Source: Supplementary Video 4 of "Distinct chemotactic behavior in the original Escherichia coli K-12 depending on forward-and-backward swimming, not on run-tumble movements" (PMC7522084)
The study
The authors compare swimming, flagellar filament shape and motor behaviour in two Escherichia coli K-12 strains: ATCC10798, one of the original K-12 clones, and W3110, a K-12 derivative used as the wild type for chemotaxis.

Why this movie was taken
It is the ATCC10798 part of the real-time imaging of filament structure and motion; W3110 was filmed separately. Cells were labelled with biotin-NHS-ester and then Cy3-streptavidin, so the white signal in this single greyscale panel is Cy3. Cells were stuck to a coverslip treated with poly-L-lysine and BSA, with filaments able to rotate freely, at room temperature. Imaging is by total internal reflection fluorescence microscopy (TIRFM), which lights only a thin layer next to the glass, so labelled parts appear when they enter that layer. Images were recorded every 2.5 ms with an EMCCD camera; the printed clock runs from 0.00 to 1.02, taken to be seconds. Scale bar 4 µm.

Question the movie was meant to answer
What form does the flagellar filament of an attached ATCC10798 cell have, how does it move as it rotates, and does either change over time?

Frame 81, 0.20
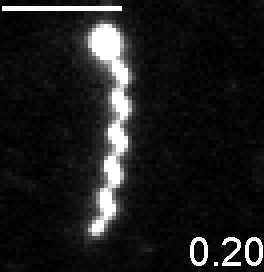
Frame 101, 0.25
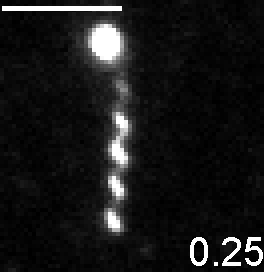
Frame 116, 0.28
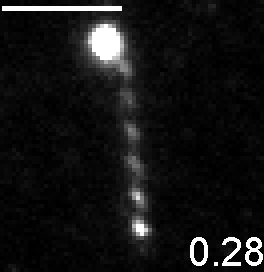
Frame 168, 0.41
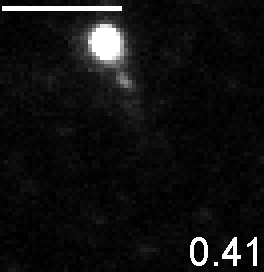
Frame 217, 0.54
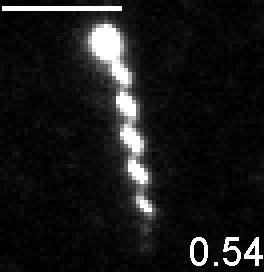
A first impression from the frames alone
The filament lifts off the glass in the tipward-wave spells and settles when the wave runs bodyward, as hook compression would predict. Frames: all three tipward episodes come with dimming. Most turns dim in the half-turn at 0.175-0.19. The base dims at 0.245 and nearly everything is gone by 0.35. The filament dims again at 0.875-0.90 (frame 364). Contact returns with bodyward turning from 0.42, and during the stop after 0.90. The first long tipward run also swings the axis fast and far. Established: a tipward wave pushes the filament toward its own hook, while a bodyward wave pulls it away; in Vibrio, a hook under compression can buckle and cause a flick. Inference: compression may destabilise the hook here and let the filament pivot upward, while tension keeps it extended along the glass. The notes treat lifting as loss of adhesion and do not link it to thrust sign.

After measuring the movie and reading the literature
Flagellum leaves glass around reversals, not clearly hook-driven
One bacterial flagellum left the glass in the only long one of its three spells of outward-running waves and came back when the waves reversed, but it also faded while nearly stopped, and in six other flagellar stretches in the same paper outward waves caused no comparable loss, so compression of its base is not shown to be the cause.

This movie follows one right-handed, curly flagellum on one stuck E. coli cell. TIRFM lights only what lies near the glass, so fading roughly means moving away. The first reader proposed that outward-running waves, which push the filament against its hook, buckle the hook and lift it, while inward-running waves settle it. The decisive tests (locked motors, stiff hooks, more curly filaments) could not be run, and the curly control panel was unreadable.

The main event is real. From frame 98 waves run tipward at 80-100 Hz, and over about 0.12 s nearly all light is lost. The base dims first, then the tip disappears. Light returns from the base within a few frames of the reversal near frame 168. Steady body halo rules out lamp, focus or bleaching as the main cause.

That is 1 of 3 tipward spells. In the third, brightness drops from 0.75 to 0.45 during a near-stop with slow tipward creep, before fast rotation starts at frame 350; it is lowest in the next stop and recovers to 0.66 without bodyward turning. The first is a brief dip within 0.7 turn, which helix phase could explain. Dimming occurs in 3 of 5 near-stops, though stops on average are flat.

The other TIRF movies give a thrust-sign test. Normal left-handed filaments send waves tipward and so also push on their hooks. None of six stretches lost light comparably, although three fluctuated or declined modestly. Helix, load and attachment differ, and these motors turn CCW, so an effect of motor sense rather than thrust survives. A W3110 filament went dark in one stop but stayed bright in another.

Evidence against my reading: brightness slope does depend on rotation sense (r = -0.44), but falls to -0.22 without the one long event.

The sideways swing follows rotation sense in 9 of 9 runs, though three swings are about 1 degree and some stops also swing. Under the paper's handedness convention its direction matches rolling along the glass, an inference that would explain the swing without buckling.

The paper uses the movie only for wave direction and reports rate and pitch. Theory already predicts that pushing filaments on soft hooks are unstable and pulling ones stable. What remains new is one lift of one filament, cause untested. Loose attachment with several sources of height change (about 0.55) is favoured over motor sense (0.2), hook compression (0.15) and body rocking (0.1). Many long CW and CCW runs of curly filaments, unsaturated and with pauses scored separately, would decide.

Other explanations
1. Hook compression under tipward thrust lifts the filament (first reader). For: spell 2, base dimming first, recovery at reversal, theory that pushing filaments on soft hooks are unstable and pulling ones stable. Against: 1 of 3 spells; spell 3 dims before fast rotation and recovers without bodyward turning; 0 of 6 tipward normal-filament stretches lift comparably. Those differ in helix, load and attachment, and the slow creep in spell 3 is itself tipward. About 0.15.
2. Motor sense rather than thrust (wall rolling, or a curved hook sweeping the base up when CW). For: gives swing and lift together; the normal-filament controls turn CCW, so they do not exclude it. Against: dimming and recovery in stops. About 0.2.
3. Body rocking lifts the base. Body halo correlates weakly with brightness (r = 0.39) and is about 29 in the long spell against 31 before; edge fits mostly failed. Not excluded. About 0.1.
4. Bleaching, lamp, focus or splice: excluded as main cause.
5. Shape change: not seen; beads look equally spaced in visible frames, and the paper finds 1.1 µm pitch in both senses. Not measurable in the dark frames.

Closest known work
PMC6048115 (opened in passages), nearest: in theory and computation, filaments pushing on a soft hook are unstable and bend while pulling ones stay straight. Same thrust-sign logic; differs in free multi-flagellated swimmers, no wall and no TIRF data. Left as new: at most one recorded lift of one pinned curly filament near glass, cause untested. PMC9021275 (opened in passages): push, pull, wrapping and overwhirling thresholds set by hook stiffness and torque; instability in both senses; cites the Vibrio flick as buckling of a relaxed hook; wall treated only for wrapping. PMC7522084 (source, opened): same movie, no link to lifting. PMC4686982 and PMC9133114 (abstracts only): flagellar precession, and stiffening of the hook under load. Lateral rolling of rotating filaments near walls is established knowledge; one search found no direct match for a pinned filament.

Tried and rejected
The brightness-slope correlation (r = -0.44) was not taken as proof: it rests largely on one long event and drops to -0.22 without it. Its shift test is significant, which counts for a sense effect, but the shifts cannot create new long events. Mean brightness by state includes frames assigned tipward without readable phase. The pSHU61 curly panel was set aside: its two stretches give opposite wave directions and the bases are unclear. Body-edge tracking failed in most epochs. Late dimming of W3110's lower-right filament was set aside because it accompanies reversal and shape change and the fixed line no longer follows it; it could equally be a case of dimming with reversal.

